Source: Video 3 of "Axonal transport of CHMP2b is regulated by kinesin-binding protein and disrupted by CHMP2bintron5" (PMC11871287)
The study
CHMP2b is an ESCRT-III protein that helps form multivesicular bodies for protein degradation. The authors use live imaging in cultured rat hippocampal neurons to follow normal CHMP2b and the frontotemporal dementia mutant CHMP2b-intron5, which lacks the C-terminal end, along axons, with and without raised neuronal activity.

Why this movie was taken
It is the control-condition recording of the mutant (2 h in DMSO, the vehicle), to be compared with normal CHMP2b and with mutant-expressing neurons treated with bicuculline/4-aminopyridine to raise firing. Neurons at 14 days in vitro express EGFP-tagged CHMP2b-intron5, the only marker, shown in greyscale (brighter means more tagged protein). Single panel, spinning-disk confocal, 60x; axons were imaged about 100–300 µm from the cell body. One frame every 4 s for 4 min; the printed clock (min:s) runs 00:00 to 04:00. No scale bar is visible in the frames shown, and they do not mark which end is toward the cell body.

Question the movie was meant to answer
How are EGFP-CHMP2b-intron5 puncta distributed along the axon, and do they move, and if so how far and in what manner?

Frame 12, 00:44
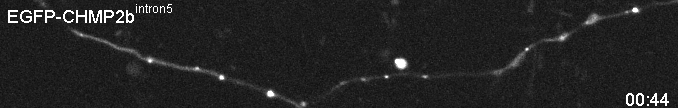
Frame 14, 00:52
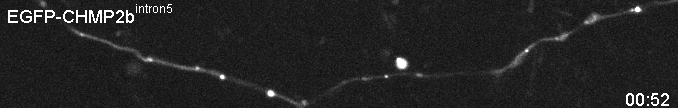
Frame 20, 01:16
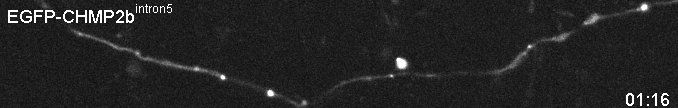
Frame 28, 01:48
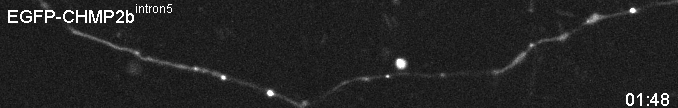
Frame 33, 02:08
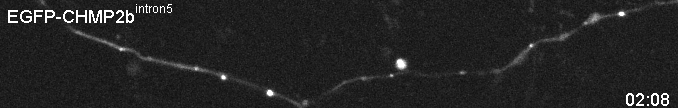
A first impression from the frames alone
The companion trails the large punctum, is lost around its reversal, and the long one-way run begins soon after. Frames: the faint companion closes on the large punctum by 00:52 and stays close on its swelling side as the large body creeps outward (01:00–01:16). It is barely resolved at 01:20 and no longer visible by 01:36, after the large body has reversed. It is not left on the thin axon when the large body later runs toward the swelling from 01:56. The notes follow the companion only to 00:52 and never link its loss to the change in motility. Established: in axons, fusion of autophagosomes with late endosomes can recruit dynein adaptors and switch bidirectional organelles to sustained retrograde transport. Inference: the companion may have fused or docked, and this may have changed the motor balance. Overlap with a saturated spot, or departure between frames, could look the same, and this is one event.

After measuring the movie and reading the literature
Small spot vanishes into larger one before run
In one nerve fibre making a dementia-linked protein, a faint spot trailed a big bright one and could no longer be told apart from it as the big one reversed; about 36 seconds later the big one began a 20-micrometre run that the paper's own labels show going away from the cell body, and nothing measured ties the two events together.

Two tests the interpretation needs cannot be run here: the large body is saturated in every frame, so fusion cannot be told from overlap, and there is one marker, so neither organelle is identified. A third, whether encounters are followed by long runs, came out against it: of five encounters looked at in Videos 3-5, only this one shows a companion lost and then a run.

The observation itself holds, once. A faint companion is resolved beside the large punctum in all 19 frames from 3 to 21. It swings out to about 11 px, returns, and from frame 14 trails about 5-6 px (0.75 um) behind while both creep right. It is last resolved at frame 21; the body reverses from frame 22. A weak shoulder lingers to frame 27. An added spot of similar brightness would have been found at 5.5 px or more but not within 3 px, and no comparable spot remains on the adjacent thin axon through frame 34. It probably ended within about 0.4 um of the body, though it might have slipped into the bright swelling, where my light test had no power. The loss also coincides with a spell of blur, and measured light falls afterwards.

The body then creeps left, almost stops at frames 28-30, and runs about 20 um from frame 30-31, 36 s after the loss. Evidence against a causal link: the pair were already close at frames 2-6 without a run; another punctum in this axon loses sight of a faint neighbour and shifts only 1.6 um; this same body later passes a small spot that stays behind, then stops; in Video 4 two puncta overlap, part and overlap again; small puncta here travel 4.6-6 um with no visible partner. In favour: the reversal is close in time to the loss, and in Video 5 an encounter also precedes a run, but there the small spot survives. These are hand-picked events, not a rate.

Direction is settled by Fig 4B, which is this recording: left is anterograde. The known switch of autophagosomes to dynein after fusing with late endosomes would send the body the other way. The paper already plots this run, calls processive movement of the mutant rare and invokes tug-of-war; Fig 8 shows the same for other mutant axons. Only the companion's trailing and loss is left unremarked in the passages read.

Best account: overlap or docking, and an unrelated rare run (about 75%). A merger-triggered anterograde run is possible (about 6%). Unsaturated two-colour imaging with every encounter scored would decide.

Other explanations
(1) Fusion without effect on motility, about 10%. For: the companion is not seen again to f34. Against or unusable: measured light falls and the body is saturated.
(2) Fusion or docking that triggers the run, about 8%. For: order of events. Against: 36 s lag with a near stop, 1 of 5 encounters, runs without a visible partner. The retrograde-dynein form is contradicted: Fig 4B marks left as anterograde, so the run is anterograde and the trailing phase before it retrograde.
(3) Departure between frames or dimming, about 7%. Against: no comparable spot on the thin axon; the moving spot at 229-219 px in f24-29 was already at 239 in f19, before the loss, so it is not the companion. Not excluded: entry into the swelling; its light shows no step, but the companion-light calibration came out negative, so that test has no power. V5 shows a spot change sides within two frames.
(4) Noise or drift: rejected.

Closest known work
PMC11871287 (opened, source): nearest. Same track plotted, processive runs called rare, tug-of-war given as explanation. Left as new: only the companion's trailing and loss, seen once.
PMC5235353 (opened): states that retrograde transport of nascent autophagosomes is initiated by fusion with late endosomes carrying dynein-Snapin, citing Cheng 2015; two markers. Same idea of fusion changing motility; here one marker and an anterograde run.
PMC6262218 (opened): CHMP2B-intron5 structures in dendrites are stationary without recovery after bleaching; it cites impaired endosome-lysosome fusion with mutant CHMP2B in non-neuronal cells, mildly against easy fusion; dendrites, not axons.
Search openings only: PMC6884526 (retrograde amphisomes, SIPA1L2-dynein); PMC8732932 (maturing autophagosomes move outward in HEK293T cells and astrocytes); PMC8186482 (tethering and kiss-and-run in HeLa).

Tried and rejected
Needed tests that could not be run: fusion versus overlap (saturated, one channel) and organelle identity (no LC3/Rab7). Needed test that came out against: encounter followed by a run, 1 of 5 in the form claimed. Summed light falls and tracks width, unusable. Swelling photometry for a hidden departure: no step, but its own calibration gave negative companion light (-382 to -1060), so it proves nothing. Departing-spot search on the thin axon: none. Two-sided fit unstable inside about 3 px and ambiguous at f15, 16, 18. Censored 2-D volume poorly constrained. First kymograph script failed and was rerun.

